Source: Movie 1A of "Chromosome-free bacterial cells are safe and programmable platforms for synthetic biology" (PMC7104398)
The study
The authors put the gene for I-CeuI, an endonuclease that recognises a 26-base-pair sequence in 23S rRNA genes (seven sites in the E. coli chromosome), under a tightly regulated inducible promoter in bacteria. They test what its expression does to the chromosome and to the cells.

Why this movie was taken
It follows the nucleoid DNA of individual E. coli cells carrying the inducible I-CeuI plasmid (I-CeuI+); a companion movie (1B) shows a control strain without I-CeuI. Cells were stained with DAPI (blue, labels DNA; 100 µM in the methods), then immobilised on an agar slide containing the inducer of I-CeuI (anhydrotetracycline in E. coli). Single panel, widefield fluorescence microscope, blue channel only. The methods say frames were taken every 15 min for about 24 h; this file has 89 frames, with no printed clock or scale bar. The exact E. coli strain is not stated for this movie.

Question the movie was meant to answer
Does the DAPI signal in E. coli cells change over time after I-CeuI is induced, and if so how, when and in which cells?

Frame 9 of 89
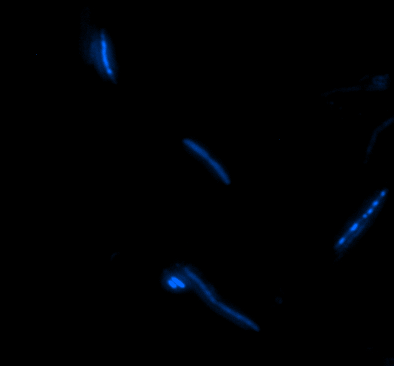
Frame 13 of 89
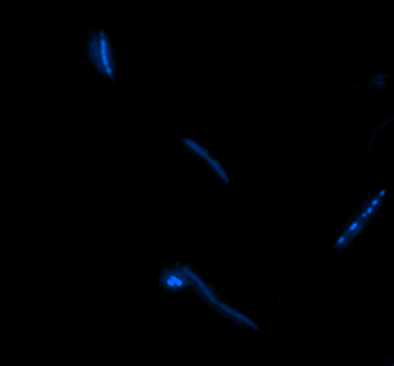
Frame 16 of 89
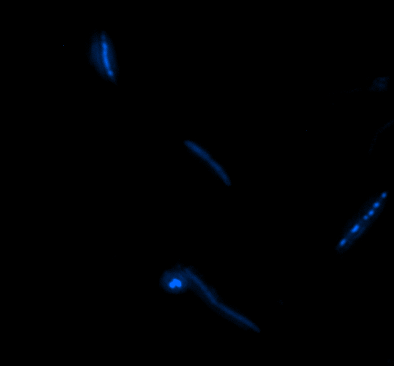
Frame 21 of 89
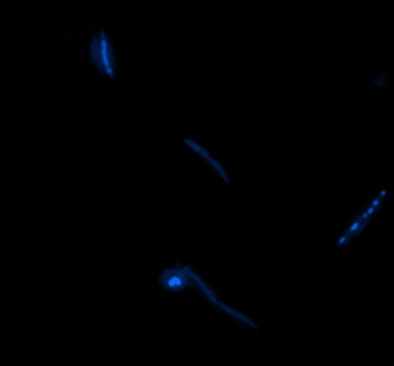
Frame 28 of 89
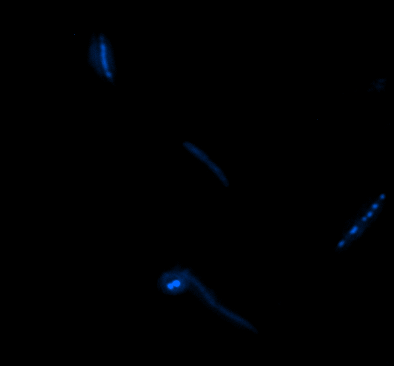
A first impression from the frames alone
A subset of cells keeps condensed DNA for the whole movie. Seen: while the filament and isolated rod fall to a weak residue, the lobes stay saturated to frame 89 and the beads keep their order and spacing from about frame 9. If I-CeuI cuts every chromosome copy and broken ends are open to RecBCD, compact DNA should not last this long. Inference: condensation may shield ends from nuclease, these cells may have died or run out of ATP before digestion, or they may never have made enough enzyme. Early compaction would then mark cells that escape chromosome removal, which matters for a method meant to produce chromosome-free cells.

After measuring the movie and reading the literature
One bright DNA pair escapes the general fading
After a DNA-cutting enzyme was switched on in E. coli, one of five measured bright objects (a pair of DNA bodies) kept its stain, while the other four, including two called 'condensed', lost about two-thirds or more, so early DNA clumping does not mark cells that escape DNA removal in this movie.

First, what cannot be tested here: the bright lobes are saturated, and no marker shows cutting, viability or ATP. The cause of persistence is therefore open.

I-CeuI cuts the E. coli chromosome at seven rRNA sites, and open ends should then be digested by RecBCD. The first reader saw condensed DNA lasting to the end and proposed that early compaction marks escaping cells. The sighting is partly right; the rule is not supported.

One of five measured bright objects is a real exception. With one pixel rule for all, the rim of the two-lobed clump keeps 89% of its signal at frame 43, while the other four keep 10-26%; at frame 89 it reads 124% against 17-33%. A reading above 100% shows that this is not a pure DNA measure. A simulated collapse with all DNA kept predicts only about 50%, so diffuse stain or defocus also contributes. The clump begins as two parallel cell-shaped bars and shrinks to blobs. Among 21 control objects, none shortened comparably.

The other two 'persistent' cells are not exceptions. The beaded cell keeps its bead positions but ends with 33% of its signal, the curved cell with 34%, the distal filament with 28%, the rod with 17%. Using only pixels that never clip, the first two keep somewhat more (44 and 42% against 32 and 18%), and single beads keep 25-86%. That is a modest difference in a graded residue.

Compaction fails as a predictor here. The filament is beaded at frame 1, loses most contrast by frame 5, and its bead sites end at 1-42%. The curved cell, with little rearrangement, matches the beaded one. In P. putida and R. eutropha, 0 of 29 and 0 of 32 objects kept full signal and concentration did not predict the final fraction, though that metric is crude and one movie has display jumps.

The likeliest account, at about 55%, is that the clump was dead, permeable or poorly induced. Its collapse, absent in controls, counts against a plain uncut cell and leaves a damage-type compaction with stalled digestion possible; ciprofloxacin breaks cause lasting compaction.

The paper already shows incomplete removal: SI Fig. S3b levels near 24%, colony counts leave 1.4-3.8% parents, and Fig. 2 leaves a GFP-positive minority. What I did not find described is a collapsed, stain-retaining clump. With one example and none in three other I-CeuI+ movies, it deserves a control with unsaturated imaging of many cells, not a claim.

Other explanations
A) Compaction shields cut ends from RecBCD (about 10%). For: the lobes collapse and persist; beaded cell 33% v rod 17%; individual beads keep up to 86%. Against: the beaded filament fades; the curved cell, with little rearrangement, keeps 34%; no relation in movies 2 and 3 (weak).
B) Cut DNA undergoes a RecA/RecN-type damage compaction and digestion stalls (about 20%, raised because control cells do not collapse). For: persistent compaction after breaks is published. Against: the published endpoint is midcell compaction, unlike scattered beads; no RecA or RecN data.
C) Saturation, clipping, defocus or stain redistribution alone create the persistence (about 10%). For: core saturated; skirt exceeds 100% late and exceeds the simulated value for conserved DNA; several objects brighten late. Against: both unsaturated rules separate the clump from all four neighbours in the same frames.
D) Debris or a DAPI aggregate (about 5%). Against: starts as two cell-shaped parallel bars.
Uniform photobleaching does not explain neighbours differing in one field.

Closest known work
Nearest opened: PMC12462666 (passages): ciprofloxacin breaks cause RecN/RecA-dependent midcell DNA 'supercompaction' in E. coli lasting several hours. Same: lasting compact nucleoids after break-inducing treatment. Differs: drug, midcell endpoint, no chromosome removal. 
PMC7104398 (source, opened): same movie; mean residue and escapers reported, no single-cell morphology.
What is left as new: one collapsed, stain-retaining clump under induced I-CeuI, with cutting unproven.
PMC9084601 (opened, passages) and PMC13012131 (opened, keyword passages): later SimCell work, nothing on a condensed DAPI subset in what I saw. PMC11881285 (opened; keywords gave no match). Abstract only: PMC10714372 (mitomycin C, recN mutant nucleoid fragmentation); PMC9638926 (fragmented E. coli chromosomes release surprisingly little DNA from precipitated nucleoids).

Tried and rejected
Fixed lobe box cut across the bars; replaced by a half-disc away from the filament. First halo centre was misplaced and gave zeros (corrected in 27). First comparison of skirts used unequal rules; repeated with equal rules. My simulation did not reproduce the lobe skirt (47-51% for conserved DNA v 81-124% seen), so I do not convert the skirt to DNA. First object table stopped on a zero start value in the control (redone in 19). Control Spearman 0.67 goes in the direction of concentration predicting retention, but the first frame is less sharp and there is no loss to predict, so I set it aside. Six searches found no prior report of DNA-retaining condensed I-CeuI cells.

